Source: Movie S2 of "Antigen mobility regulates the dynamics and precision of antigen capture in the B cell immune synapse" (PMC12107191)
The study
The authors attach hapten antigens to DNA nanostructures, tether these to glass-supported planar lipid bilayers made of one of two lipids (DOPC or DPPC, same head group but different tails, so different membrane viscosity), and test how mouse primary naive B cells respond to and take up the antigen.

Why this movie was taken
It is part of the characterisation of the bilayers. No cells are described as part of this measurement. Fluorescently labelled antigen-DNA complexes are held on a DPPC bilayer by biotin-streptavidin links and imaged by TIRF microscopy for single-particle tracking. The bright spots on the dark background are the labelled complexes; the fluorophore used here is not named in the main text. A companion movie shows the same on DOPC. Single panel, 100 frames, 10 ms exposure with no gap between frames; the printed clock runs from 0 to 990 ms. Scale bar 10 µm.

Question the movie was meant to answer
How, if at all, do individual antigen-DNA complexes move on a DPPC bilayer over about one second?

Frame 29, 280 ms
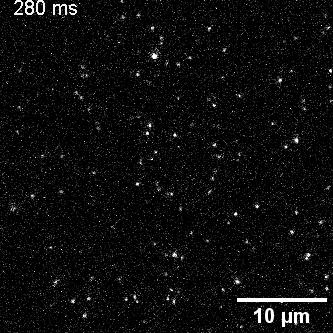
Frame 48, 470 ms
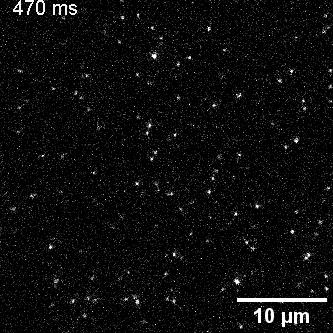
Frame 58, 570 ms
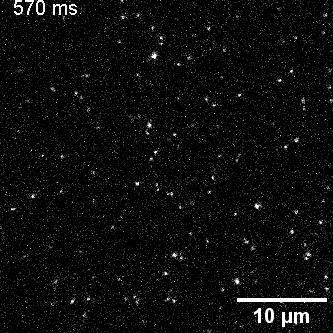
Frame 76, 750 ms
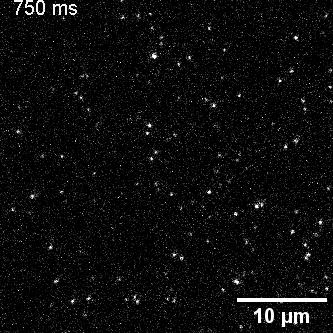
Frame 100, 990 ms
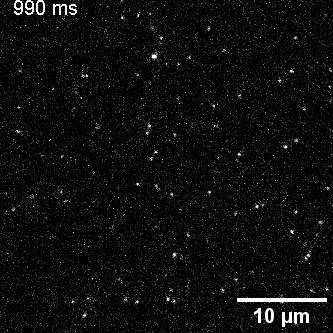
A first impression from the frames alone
One complex alternates rests and long jumps on a bilayer that pins nearly all the others. Seen: a compact signal wanders from 580 ms, rests 670-700 ms, disappears, returns near the same area at 770 ms, rests again (800-840, 890-920, 950-970 ms) and jumps up to about 1.6 µm, while neighbours stay fixed. Known: a gel-phase lipid anchor should not slide micrometres in tens of milliseconds. Inference: a weakly held complex may release, travel briefly through solution and rebind, or it may cross a fluid patch or packing defect. While resting it looks like a pinned complex, so it may be sampling the same pinning sites. The dark gaps leave identity uncertain.

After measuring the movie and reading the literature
One antigen complex hops while its neighbours stay put
On a stiff membrane where about a hundred labelled antigen-DNA complexes sit still, one bright spot appears halfway through the one-second movie and alternates rests of 30-50 ms with jumps of 0.3-1.6 µm; why it moves is untested, but weak attachment with repeated release and landing fits best.

On a gel-phase DPPC bilayer, tethered antigen-DNA should barely move, and the spots here largely do not: clean neighbours scatter by 0.02-0.03 µm over a second. One spot of about 105-132 differs. It appears at 570 ms near the top edge, at half brightness, then alternates rests with jumps. The rests fall at 670-700, 800-840, 890-920 and 950-970 ms, as first reported, and the largest displacement is 1.60 µm in 20 ms. Leaving out one doubtful frame, its one-frame steps are 13 short, 13 long and only 2 between; a single Brownian motion of equal mean square step gave as many short steps in none of 50,000 simulations. The observation holds, for one particle.

Fixed complexes blinking in turn do not explain it: no rest site was lit before its visit. In frame 67 two partial spots share an exposure, the weaker at the next rest site, as expected of one emitter moving during it. Identity across the dark gaps is inferred; no other mover appeared in the field.

The cause is untested, because no recording without biotin, with EDTA, or on a second DPPC bilayer is available. Three measurements favour release and rebinding. In dark frames the light is missing from a 3.8 x 5.2 µm box, so it was not blurred. It is dark in 8-9 of 42 frames against 1.6% for 17 bright pinned spots. None of 18 long DOPC tracks is as sharply two-mode. Several go the other way. One pinned spot is dark in 12 frames, seven in a row, so blinking can make such gaps. Frames 66 and 99 show broad near-surface blobs. DOPC movers take steps as large, sometimes rest, and sometimes go dark. With an unsaturated biotin-DOPE anchor at 37 C, a fluid patch stays open. The spot outshines ten close neighbours but lies within the range of the brightest pinned spots, so its make-up is unknown.

The paper reports only averages on DPPC, 0.057 µm2/s and an exponent of 0.37, and its Fig. S2B crop leaves out about half of this path. The nearest result I opened is hopping of C2 domains by release and rebinding on fluid bilayers; DNA sticking reversibly to gel-phase DPPC through divalent ions is also known, and the DPPC preparation includes a magnesium wash. I judge this a single new case of a known kind, probably a weakly attached sensor or contaminant, of modest interest.

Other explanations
(1) Fluid patch or packing defect plus dye blinking; about 25%. For: anchor is unsaturated biotin-DOPE in DPPC at 37 C, near melting; DOPC movers have similar step sizes and some rests. Against: 0 of 18 DOPC movers as two-mode; a patch of at least about 2.5 x 3.3 µm is needed; at the paper's DOPC D of 1.9 µm2/s, 1.60 µm in 20 ms has p about 5e-8, but 2e-3 at 5 and 0.04 at 10 µm2/s, so speed does not exclude it. The path is no emptier of pinned spots than chance (p=0.37). (2) A different object (double complex, lipid debris, unanchored streptavidin-DNA) gliding or skipping; about 20%. For: resting light 2490 versus 1000-1900 in ten nearby spots. Against: inside the 1620-5634 range of the 17 brightest pinned spots, so brightness is no proof. (3) Several unrelated particles in turn; about 7%. Gaps 72-77, 86 and 89 break identity; against: no other mover in the field in 1 s. (4) Fixed complexes blinking in turn; about 2%; against: no site was lit before its visit. (5) Drift or compression artefact; <1%.

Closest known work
Nearest opened: PMC4671060 (passages read), C2 domains on fluid supported bilayers jump by detaching, a bulk excursion and rebinding. Same: long jumps between visible surface stays. Different: a peripheral protein that also diffuses on a fluid bilayer, many tracks, fitted tail. PMC8154537 (opened, passages): DNA binds gel-phase DPPC through divalent cations, reversibly, and not fluid PC; supplies a possible weak bond, no single-particle hops in what I read. PMC11957375 (opened, passages): single-lipid mobility varies over three orders of magnitude in DOPC and DPPC bilayers; planar DOPC median 5.2 µm2/s. Seen as search results only, not opened: PMC4161299 (PTEN hopping), PMC11129298 (nanoplastic on POPC), PMC10217107 (simulated DNA segments). Left as new: only that 1 nominally biotin-anchored antigen-DNA spot did this on gel DPPC.

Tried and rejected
Drift and repeated frames. Fixed blinkers: occupancy of each site over 100 frames; a real one at (226,22) was excluded. Blur as cause of dark frames: box-summed light, bright frames as positive control. Single Brownian D, repeated without the doubtful frame 94. A second DPPC mover: none; other wide tracks were neighbour switches. A pin-free patch: not beyond chance. Dropped or weakened: "too fast for a fluid bilayer"; "too bright for a normal complex"; "pinned spots never stay dark" (one does).

